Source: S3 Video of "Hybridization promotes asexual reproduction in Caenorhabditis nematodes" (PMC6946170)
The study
The authors cross two sister species that each consist of females and males, C. nouraguensis and C. becei, in both directions, and examine the offspring and how they inherit maternal and paternal DNA.

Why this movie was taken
It records embryos from one direction of the cross, C. becei females (strain QG711) mated to C. nouraguensis males (strain JU1825). Companion movies show embryos from matings within each species and from the reciprocal cross. Embryos were cut out of gravid females about 24 h after the L4 stage and mounted together on a 2% agarose pad. Imaging is label-free DIC (60x oil lens), so there is no fluorescent marker; contrast is grey-scale relief. Single panel with seven embryos in view. Z-stacks were taken every 3 min for 10 h; 201 frames fits this. Which focal plane is shown is not stated, and focus may not hold throughout. No scale bar or clock is visible in the frames supplied.

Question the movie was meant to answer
How do embryos from this cross develop over the recording, and do they behave alike?

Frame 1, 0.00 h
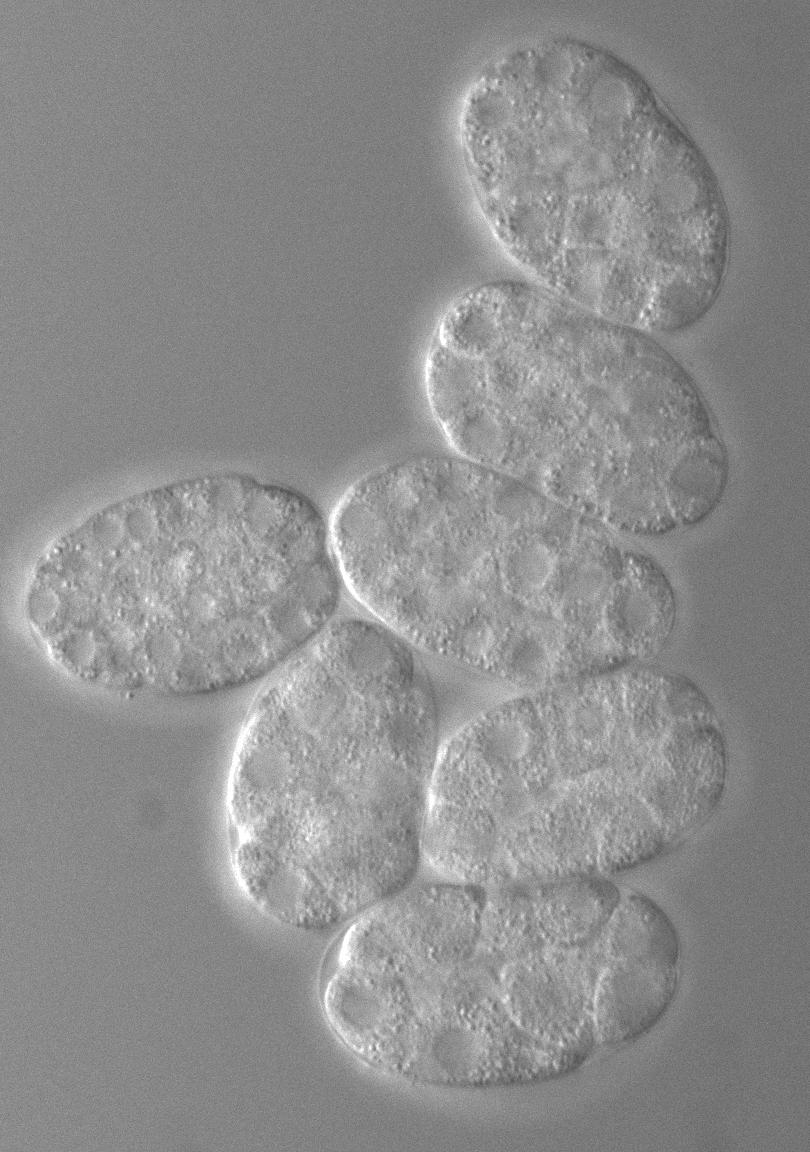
These are hybrid embryos, each with C. becei egg cytoplasm fertilised by C. nouraguensis sperm and sealed in its own eggshell. In Caenorhabditis, the egg supplies yolk, mRNAs and proteins that run the first cleavages, while the sperm brings a haploid genome and the centrioles that seed the spindles. Cleavage partitions the egg without growth, so cells shrink as they multiply. In C. elegans, the embryo increasingly needs its own transcription from gastrulation (about 26 cells) onward, then stops most division, elongates and twitches within roughly half a day. The cross therefore asks how far maternal supplies carry an embryo, and whether the two parental genomes can be inherited and used together afterwards.

All seven embryos are already past the first cleavages and many cells are in interphase, with nuclei standing out as smooth discs that exclude the surrounding yolk granules. They are not synchronous: the lowest embryo still has a few large, bulging blastomeres, whereas the leftmost holds many smaller nuclei and is probably further along. Such spread is expected from embryos dissected together but fertilised at different times, so it is not yet evidence of hybrid failure. None shows elongation or organ form; one optical plane cannot give exact cell counts.

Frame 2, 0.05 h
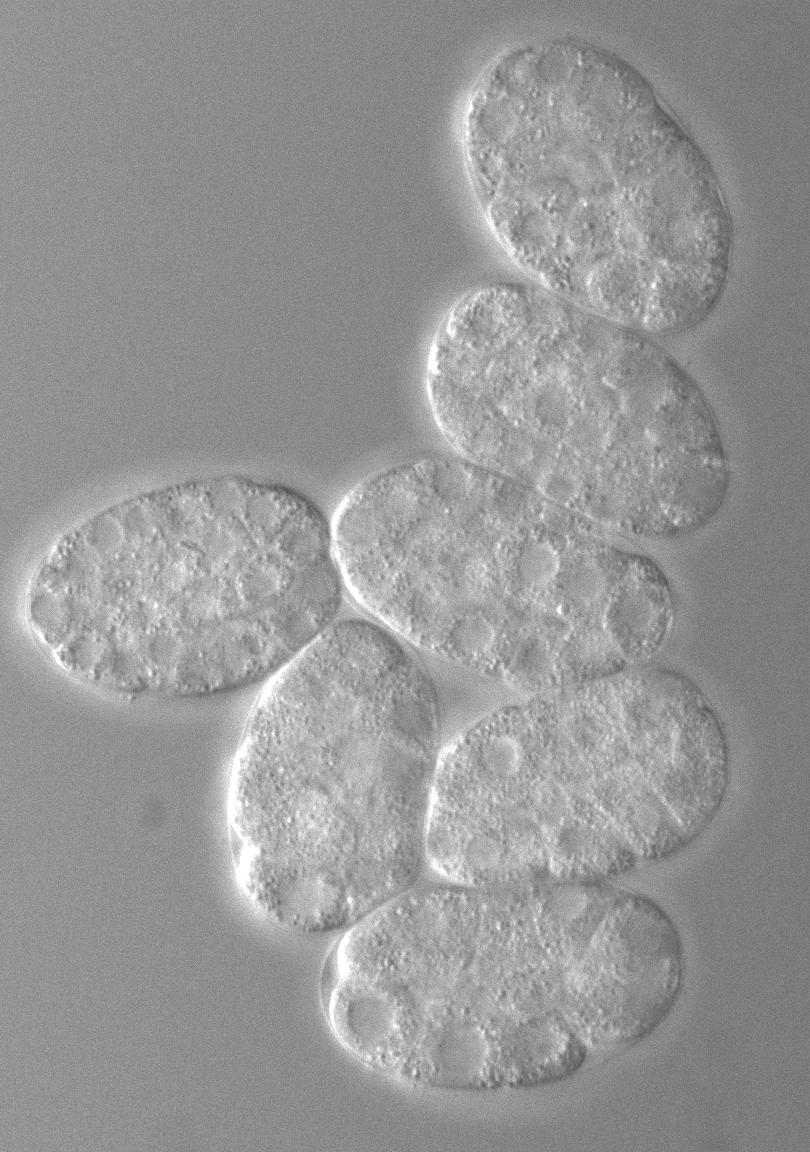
The embryos are still cleaving, and their cells are moving through the cycle on separate schedules. In the lowest embryo, the blastomeres that bulged apart have flattened together, closing the clefts along its upper side, while smooth nuclei stand out in three cells along its lower edge. That fits cells rounding up for division and then spreading back onto their neighbours, so the bulging was probably a passing state rather than a defect in adhesion.

In the embryo just above it, discs that look like interphase nuclei now appear along the lower side. In its left neighbour, the nucleus on the left flank has disappeared while the one at the lower end persists. Entry into mitosis, when the nuclear envelope breaks down and granules invade the space, would explain that loss. No spindle or chromosomes can be resolved, and a small focus change could also hide or reveal nuclei, so individual divisions are not proven. Nothing yet points to hybrid arrest.

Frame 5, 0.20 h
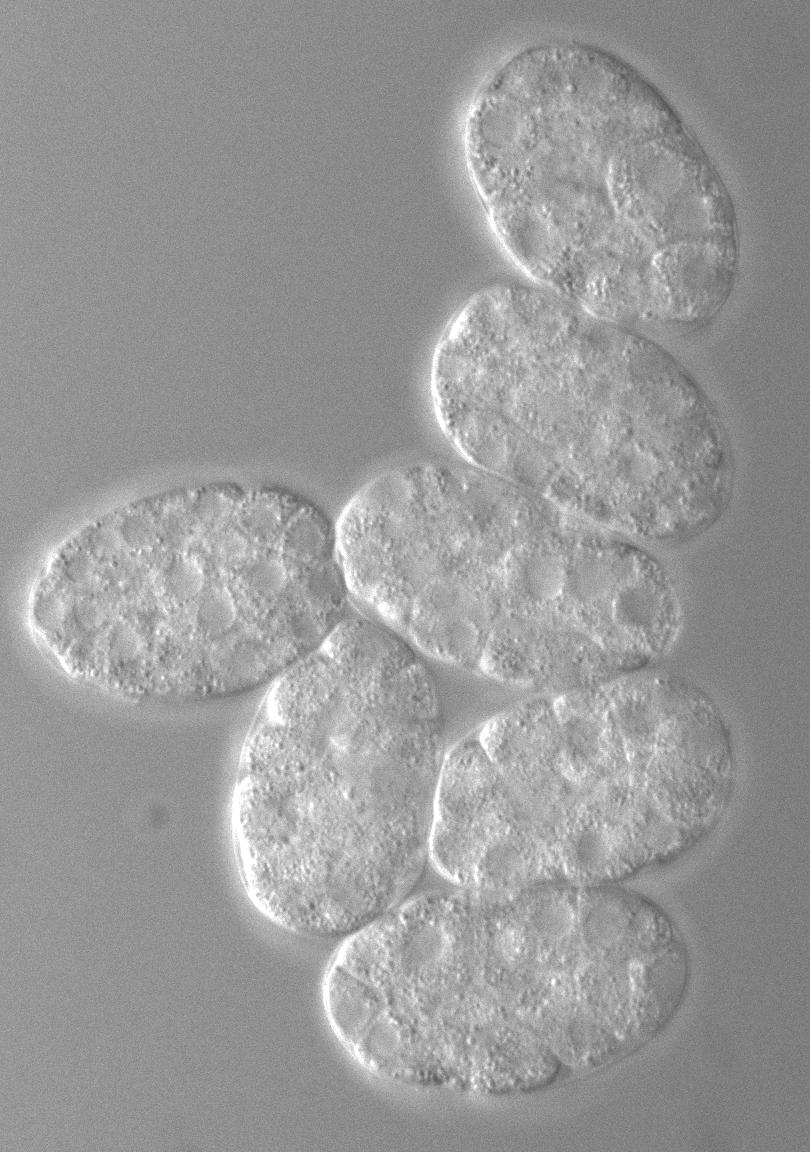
The hybrid cells are completing rapid cleavages, so the mitotic machinery is working at least well enough to divide them. In the lowest embryo, the three nuclei along the lower edge vanish together within 3 min. Three minutes later, new boundaries cross the cell at its left end, and two smaller nuclei now sit there. Envelope breakdown, cytokinesis and nuclear reassembly explain this sequence better than drifting focus. The shared timing probably reflects sister or cousin cells with matched cycles, as in C. elegans lineages.

The embryo just above follows a similar course: its prominent left-end nucleus enlarges, disappears, and a cleft then indents the surface nearby, probably a furrow or a new daughter boundary. In its left neighbour, the lower-end nucleus is also lost and a cleft opens on the upper-left flank.

These events strengthen the earlier mitotic reading. Cytokinesis, however, does not show that both parental chromosome sets segregate correctly, since DNA is invisible here.

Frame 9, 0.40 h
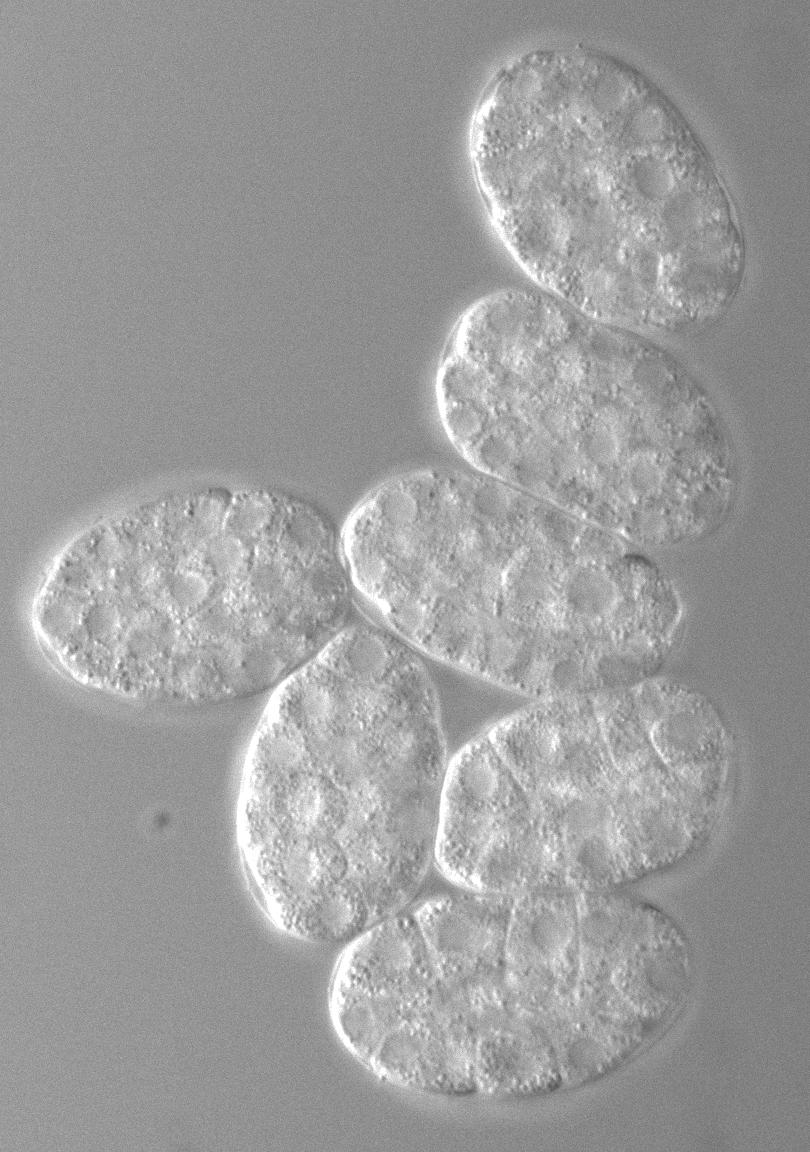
The hybrid embryos are coming out of a round of divisions and rebuilding interphase nuclei, so their cell cycles are still turning over. In the lower-left embryo, almost no nuclei were distinct at 0.20 h. One then clears at its upper tip, and others follow down the left flank to the lower end, strengthening the reading that the earlier loss was mitotic. In the embryo to its right, a straight boundary cuts off the left-end cell, whose small nucleus then enlarges. That fits a re-formed envelope importing protein as chromatin decondenses, although drifting focus may contribute. The lowest embryo now has a row of cells along its upper side, each with a nucleus, separated by fresh-looking boundaries.

The middle embryo is out of phase: its right-end nucleus fades after 0.30 h and the surface there notches, probably another division. The top two embryos show more, smaller nuclei. No embryo has visibly stalled, but chromosome inheritance remains untested.

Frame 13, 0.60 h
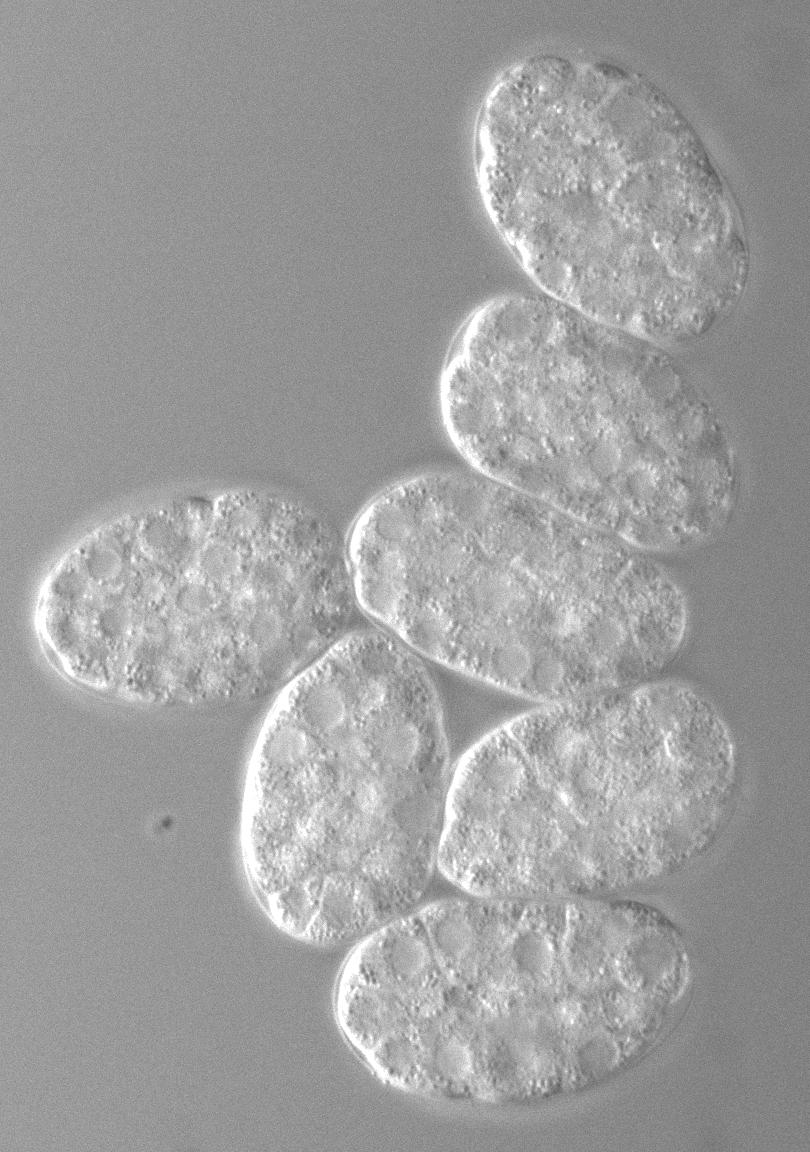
The hybrid embryos keep cycling, with different cells now in interphase and mitosis inside the same eggshell. In the embryo just above the lowest, the large right-end nucleus stays intact through 0.55 h and is gone 3 min later, while the left-end nucleus persists. Such an abrupt, local loss fits nuclear envelope breakdown. In the middle embryo, a central nucleus grows clear around 0.50 h and then fades, while two small nuclei sit side by side on the lower margin, possibly new sisters.

The lower-left embryo is mostly in interphase: its upper nuclei sharpen and look larger, and new-looking boundaries outline a cell at its lower end. The lowest embryo keeps its upper row of nuclei throughout, so those cells' interphase lasts at least about 12 min; that is not yet a delay. The top embryo loses the nuclei at its lower right end by 0.60 h while others above them stay clear, so this too is probably mitosis in a few related cells and not a focal shift. No embryo has clearly arrested.

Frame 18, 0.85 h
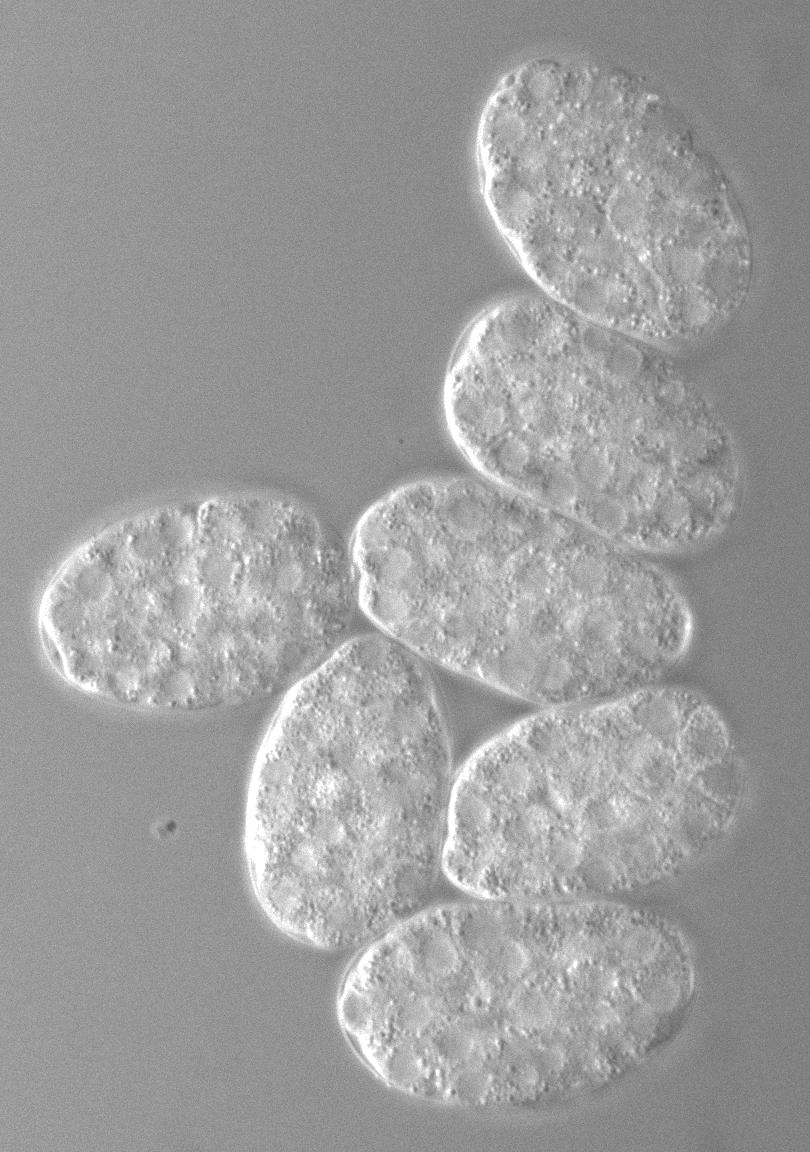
The hybrid embryos are finishing another round of cleavage, and their cells become smaller as the egg's cytoplasm is divided among more nuclei. In the embryo just above the lowest, the right end lost its large nucleus by 0.60 h; by 0.85 h, clear boundaries there outline several small cells. This strengthens the reading of mitosis followed by cytokinesis. Elsewhere in this embryo, small nuclei appear from about 0.70 h onward.

The lower-left embryo is in the opposite phase. One upper nucleus swells by 0.65 h, then the prominent upper nuclei fade between 0.70 and 0.75 h, leaving granular cytoplasm and only scattered, smaller nuclei. Near-synchronous mitotic entry by related cells is likely, though focus may contribute. In the lowest embryo, the right-hand part of the upper row is lost around 0.70–0.75 h, but the two nuclei at its left end stay intact through 0.85 h. Neighbouring cells there therefore already differ in cycle length.

In the top embryo, new nuclei are distinct at the lower right end from 0.65 h, as expected after mitosis. Chromosome segregation remains unseen.

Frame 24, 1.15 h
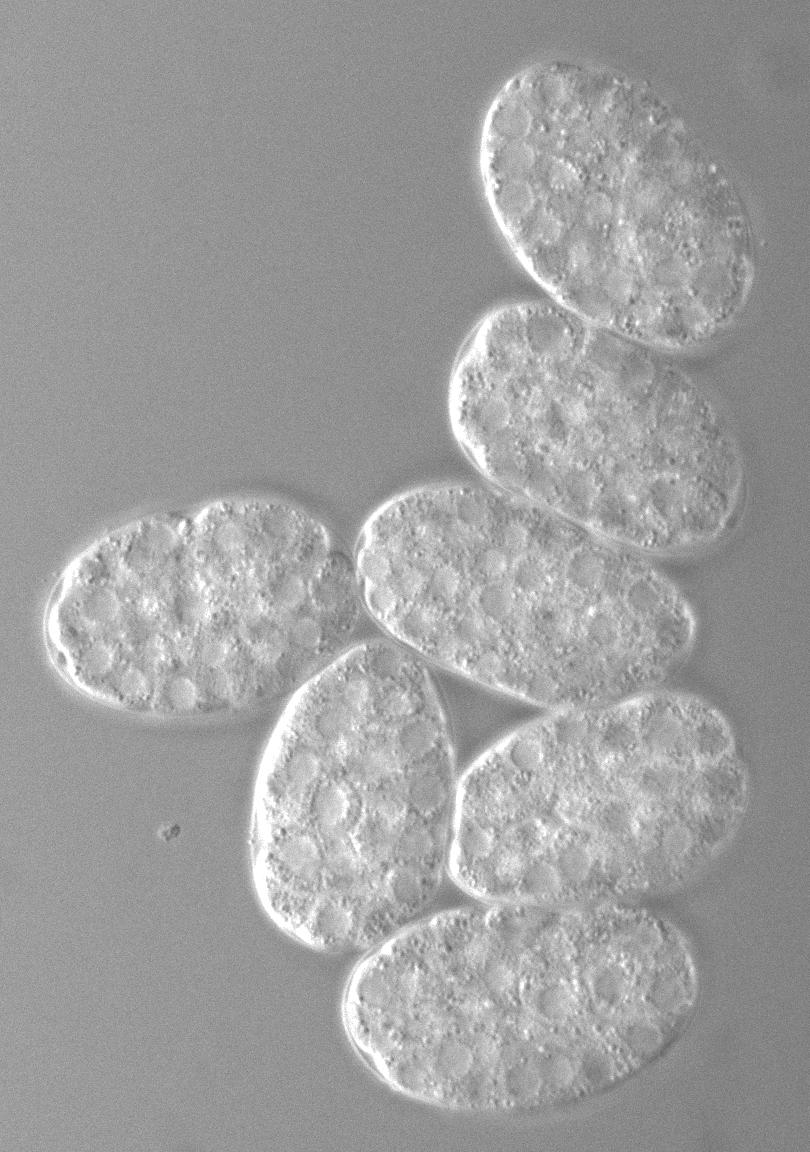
The hybrid embryos complete another round of mitosis and rebuild interphase nuclei, so cleavage is still running in all the embryos that can be followed closely. The lower-left embryo shows this best: its cytoplasm was mostly granular at 0.85 h, small nuclei clear from about 0.95 h, and by 1.15 h many smooth nuclei fill the plane. One central nucleus has yolk granules ringed around it, as expected when a re-formed envelope excludes them while importing protein. This supports the mitotic reading of its earlier nuclear loss, though focus may add to the contrast. The middle embryo likewise gains many small nuclei.

The lowest embryo is out of phase: two large upper nuclei persist through 0.95 h, then are lost by about 1.10 h as its upper margin briefly dips, probably another division. The leftmost of them can be followed from 0.40 h, so that cell's interphase lasted about 40 min while its neighbours divided.

In the leftmost embryo, an upper cleft persists and a groove now sets off cells at the right end. This could reflect division or early cell rearrangement; ingression is not shown. No embryo has clearly arrested.

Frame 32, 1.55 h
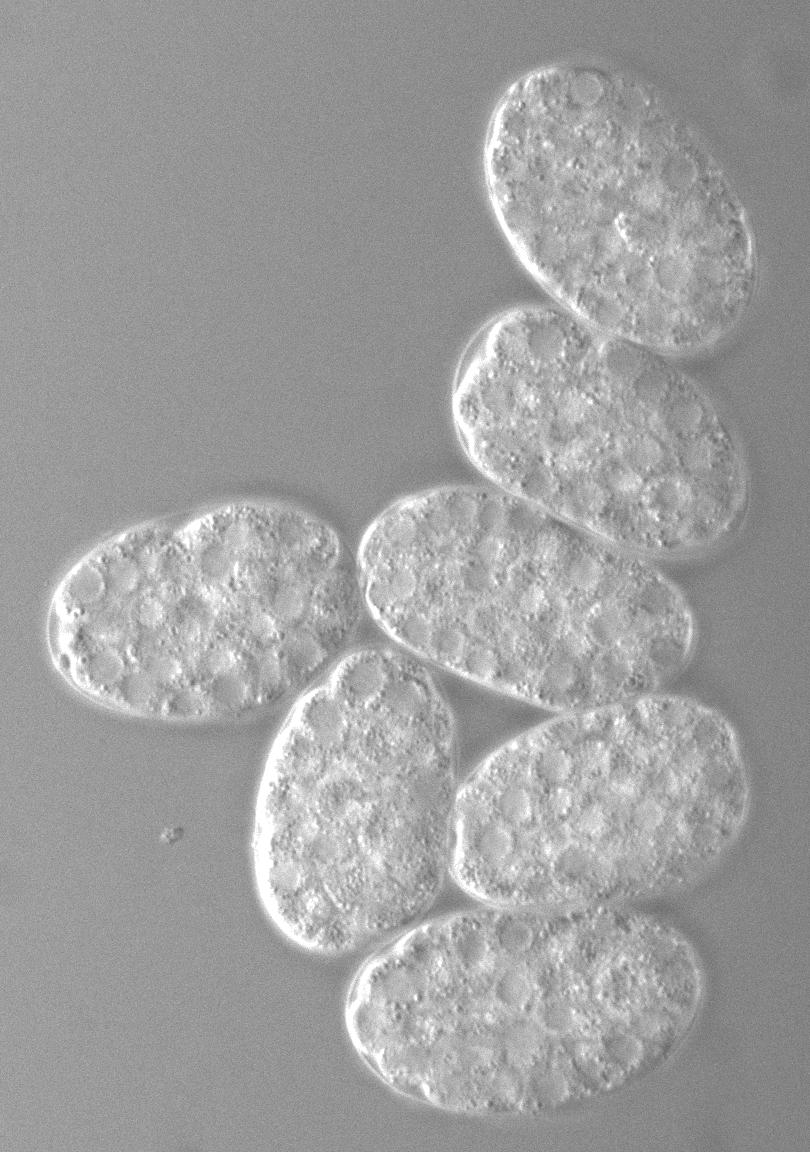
The hybrid embryos continue to cycle cell by cell, and the two halves of one embryo now run in different phases. In the embryo just above the lowest, the right half loses nearly all its clear nuclei between about 1.25 and 1.40 h, and new ones clear there by 1.50–1.55 h, which fits mitosis followed by envelope re-formation. Two nuclei at its left end stay smooth meanwhile, so those cells did not join that round.

The lower-left embryo is losing nuclei at the same time: its granule-ringed central nucleus is gone by 1.30 h, and much of the middle is granular by 1.40–1.55 h. Nuclei stay clear at its upper tip, where a notch has opened, so its cells are no longer closely in step. Lineage-specific cycle lengths would probably produce this, though focus may contribute.

In the leftmost embryo, the upper cleft becomes shallower, favouring temporary rounding or rearrangement over lasting loss of adhesion, while the right-end groove stays open and still sets off its cells. No embryo has clearly arrested, and none shows organ form or elongation.

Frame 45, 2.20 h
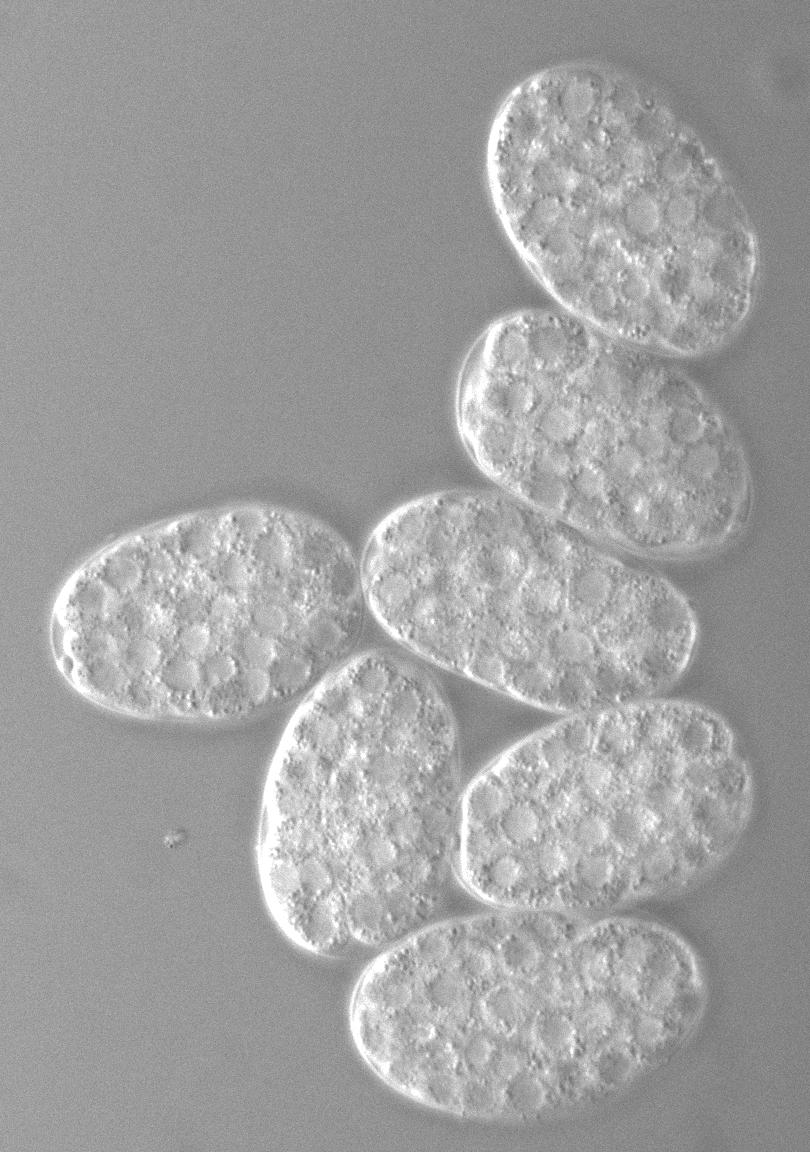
The hybrid embryos are still cleaving, but some cells now seem to stay longer in interphase. The lower-left embryo divides most clearly. Most nuclei at its upper tip fade and the notch there closes by about 1.75 h, while fine new-looking boundaries cross its granular middle. By 1.90–2.00 h many small nuclei have cleared throughout, as expected when daughters rebuild their envelopes. A cleft also opens at its lower end by 1.80–1.90 h and persists, setting off a nucleated cell; recent division or cell rearrangement could explain it.

Its right neighbour keeps large nuclei at its left end for most of the interval. If these are the same nuclei, their interphase is about as long as the 40 min seen earlier in the lowest embryo, and it has not ended. In C. elegans, cycles also lengthen unequally among lineages, so this is not evidence of hybrid arrest.

The leftmost embryo's upper cleft closes by 1.90 h and its right-end groove by about 2.00 h, so its cells have re-adhered, supporting temporary rounding or rearrangement. All seven remain compact balls of cells, with no recognisable organs or elongation.

